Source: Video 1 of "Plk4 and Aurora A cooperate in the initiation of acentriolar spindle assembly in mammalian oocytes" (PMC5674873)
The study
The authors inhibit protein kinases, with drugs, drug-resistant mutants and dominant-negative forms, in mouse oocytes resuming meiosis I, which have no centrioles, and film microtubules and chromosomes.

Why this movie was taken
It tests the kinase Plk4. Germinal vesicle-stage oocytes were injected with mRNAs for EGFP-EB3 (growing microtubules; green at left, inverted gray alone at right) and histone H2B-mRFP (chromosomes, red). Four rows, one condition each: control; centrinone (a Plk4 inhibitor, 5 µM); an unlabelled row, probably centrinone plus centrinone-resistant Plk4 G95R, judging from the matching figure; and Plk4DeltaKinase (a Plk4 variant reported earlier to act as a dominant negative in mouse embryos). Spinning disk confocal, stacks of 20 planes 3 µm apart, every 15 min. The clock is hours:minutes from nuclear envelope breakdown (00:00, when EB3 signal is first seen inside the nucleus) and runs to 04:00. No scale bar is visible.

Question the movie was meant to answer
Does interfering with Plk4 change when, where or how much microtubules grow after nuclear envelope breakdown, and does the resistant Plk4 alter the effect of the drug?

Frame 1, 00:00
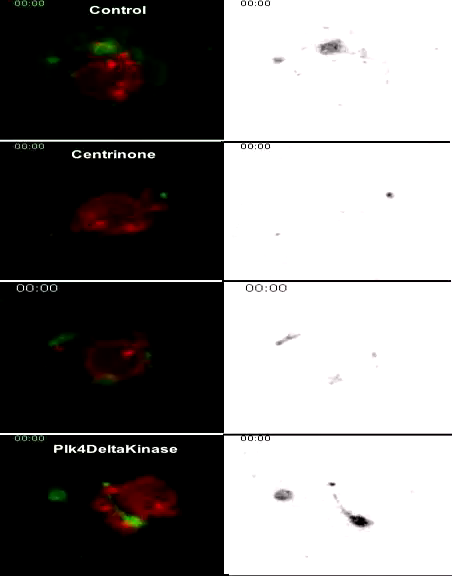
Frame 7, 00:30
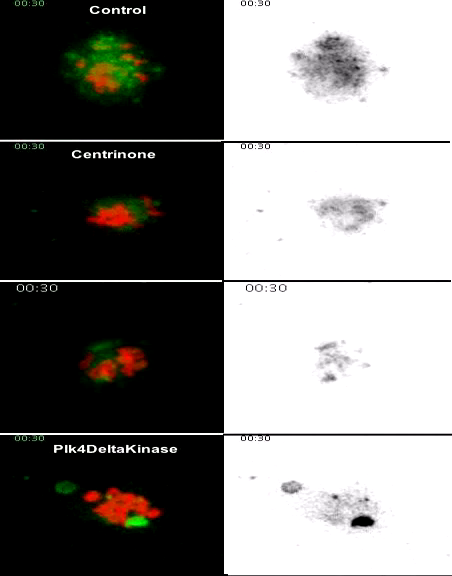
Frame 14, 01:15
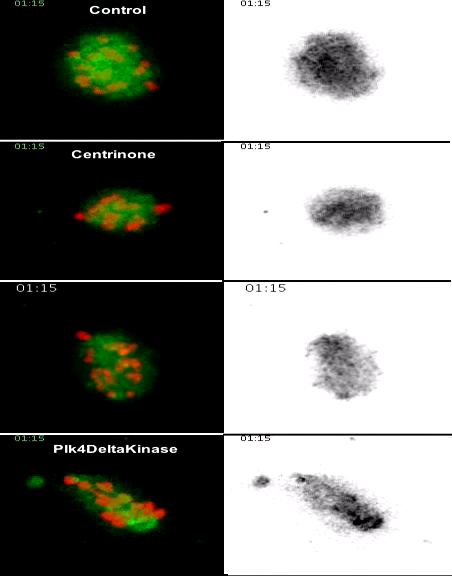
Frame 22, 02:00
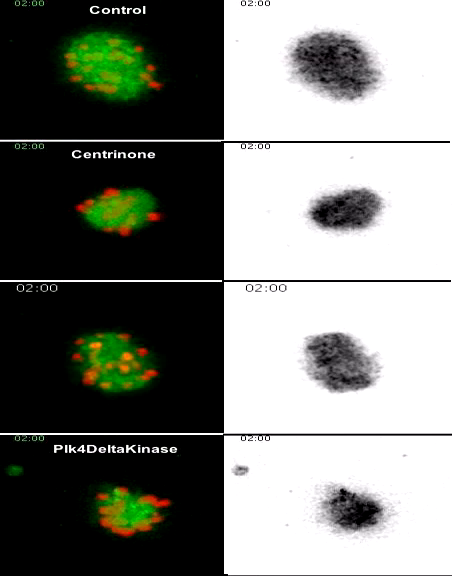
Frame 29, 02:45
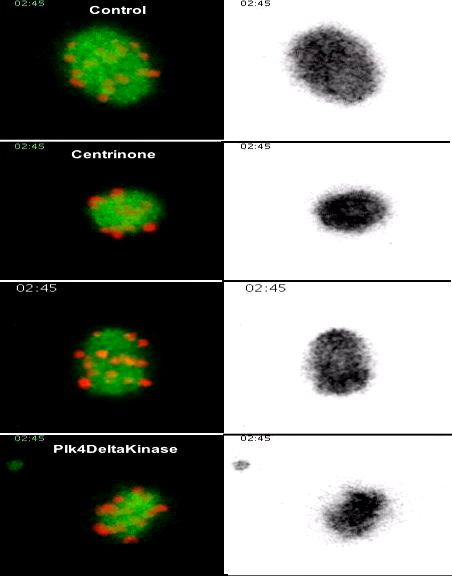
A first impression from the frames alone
The distant focus retreats only while the main array is stretched, then stops when the array collapses. Seen: the focus comes slightly closer until 00:45. It moves away between about 00:45 and 02:00, while the array first becomes long and lopsided with one end reaching toward the focus's side. It then largely holds its distance once the array has become a ball. Inference: the timing fits pushing by microtubules growing from the nearer end, or cytoplasmic flow as the array rearranges, better than steady random drift. The array's secondary focus is pulled inward between 01:30 and 02:00 while this one moves outward, so two foci in one cell move in opposite directions. A capture boundary between inward pulling and outward pushing is a guess. Actin-driven transport or stage drift relative to the array are alternatives.

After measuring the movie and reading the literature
Round green body drifts away from forming spindle
In one mouse egg cell making an altered Plk4 protein, a 5-micrometre green body near the forming spindle moved about 14 micrometres further away in 75 minutes and then more slowly, but nothing here shows that the spindle's shape drove this or that the body is a microtubule centre.

As a mouse oocyte re-enters meiosis, scattered microtubule centres are drawn to the chromosomes and build the spindle. The first reader noticed one green focus doing the reverse in the Plk4Δkinase oocyte, and proposed that it retreats only while the main array is stretched. The evidence is one body in one cell, and the tests that could show a cause cannot be run on this movie.

The retreat is real. Only 17 of the 43 frames are distinct, and the display is about 1.5 times too wide, so I converted to micrometres using the published panels. The focus starts 20.8 µm from the array, comes to 17.4 µm at 00:45, reaches 31.7 µm at 02:00, then gains about 4 µm in two hours.

The coupling to array shape is not there as stated. The array is most elongated at 01:15. Afterwards it shortens and its near tip withdraws 6.4 µm, yet the focus moves out another 9.2 µm, about two thirds of the retreat. Nor does it fully stop: it keeps sliding sideways while fading near the crop edge. The retreat rate correlates with elongation over part of the movie, but 5 of 16 time alignments do as well over the whole. The dot at the array's near end first moves out with the focus, and only after 01:15 moves the opposite way.

What moved it is untested. A driftless walk seldom gives such a run, although the body's own steps in shuffled order do in 16% of trials. My first thought, that the cytoplasm carried everything together, failed its test: few specks matched the focus's steps (3 of 32, p 0.21). One speck kept pace from 01:15 to 02:15 but went the other way before that. The early part, to 01:15, could therefore still suit pushing. I hold passive displacement only as the likeliest of several open causes.

In 10 other oocytes, a tracker that finds this body found 8 small spots and none with a similar retreat. None is comparable in size, and no second Plk4Δkinase oocyte is available.

The body's identity is also open. The paper labels this row's green as GFP-ΔK plus EGFP-EB3 (construct), so a 5-6 µm, sharp-edged, fibreless ball need not be growing microtubules.

Fig. 1D shows the body to 1:00 without comment and crops it out at 2:00; text and supplement passages read do not report its motion. Published tracks describe inward capture with random motion about 10-20 µm from chromatin, so an uncaptured focus there is unsurprising. Only the single outward run remains as unreported.

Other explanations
1. Microtubules from the nearer end push the focus, about 20%. For: the fastest step (3.6 µm in distance) is 01:00-01:15, as the tip advances; the edge gap is steady at 7.6-9.8 µm from 00:30 to 01:15; the lower-left speck does not share this first part. Against: two thirds of the retreat follows while the tip withdraws; no bridge is seen, though display thresholding could hide one.
2. Flow driven specifically by the array's rearrangement, about 15%. For: same window. Against: rate does not follow array lengthening (rho -0.03); specks show no significant shared motion.
3. Actin-driven outward transport, about 15%. For: continued movement toward the panel edge is compatible. Against: nothing tested; no actin label and no visible cell edge.
4. Something else, including mixed causes, about 10%.
Identity, separate from cause: this row's green mixes EGFP-EB3 with GFP-ΔK (Fig. 1D label; EGFP-ΔKinasePlk4 construct). The body is about 5-6 µm wide, sharp-edged, mottled, without visible radial fibres. A GFP-Plk4Δkinase-coated body and a real cytoplasmic MTOC are both possible; neither is shown.
Artefact: bleaching, saturation or repeated frames cannot create the displacement; the sideways stretch exaggerates it and was corrected.

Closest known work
Nearest opened: PMC5051731 (passages), a model fitted to mouse oocyte MTOC tracks. Motion is toward chromatin, directed near chromatin and near the cortex, random in the mid-zone (about 10-20 µm); some move in late; MTOC radius 2-3 µm. Same: body size, and the 17-20 µm starting distance, near the zone of random motion. Differs: no sustained outward run in the passages read. Left as new: one 14 µm outward run of one body of unproved identity.
PMC4501430 (passages): MTOC fragmentation, with spindle MTOCs partly recruited from the cytoplasm and dynein-dependent movement of cytoplasmic MTOCs. Differs: no outward retreat in the passages read.
PMC3898710 (passages): Plk4Δkinase in embryos gives monoasters; engineered membrane Cep152/Plk4 particles move up to 5 µm between pole and membrane. Differs: embryos, tethered particles.
PMC4966953 and PMC6959240 (abstracts only): cytoplasmic streaming in mouse oocytes; actin-based spindle movement.
From memory, a lead only: metaphase cytoplasmic MTOCs that stay away from the spindle and affect its position; four searches did not return it.

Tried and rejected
Shared movement of all specks with the focus: tested, not significant (3 of 32, p 0.21; 9 of 93, p 0.27), which weakened my own first reading. Pure driftless random walk: p 0.0065 with the window position free, but its length chosen after seeing the data. Correlation with aspect ratio: naive p 0.008 not accepted, since circular shifts rank it 5 of 16. Correlation with change of array length: none. First track clipped the panel and lost the focus after 03:15; replaced in a check. First other-movie tracker failed its positive control (size limit 150) and was replaced. Video 4 tracking followed labels; discarded. Oocyte outline or flow mapping: signal outside the spots is black.

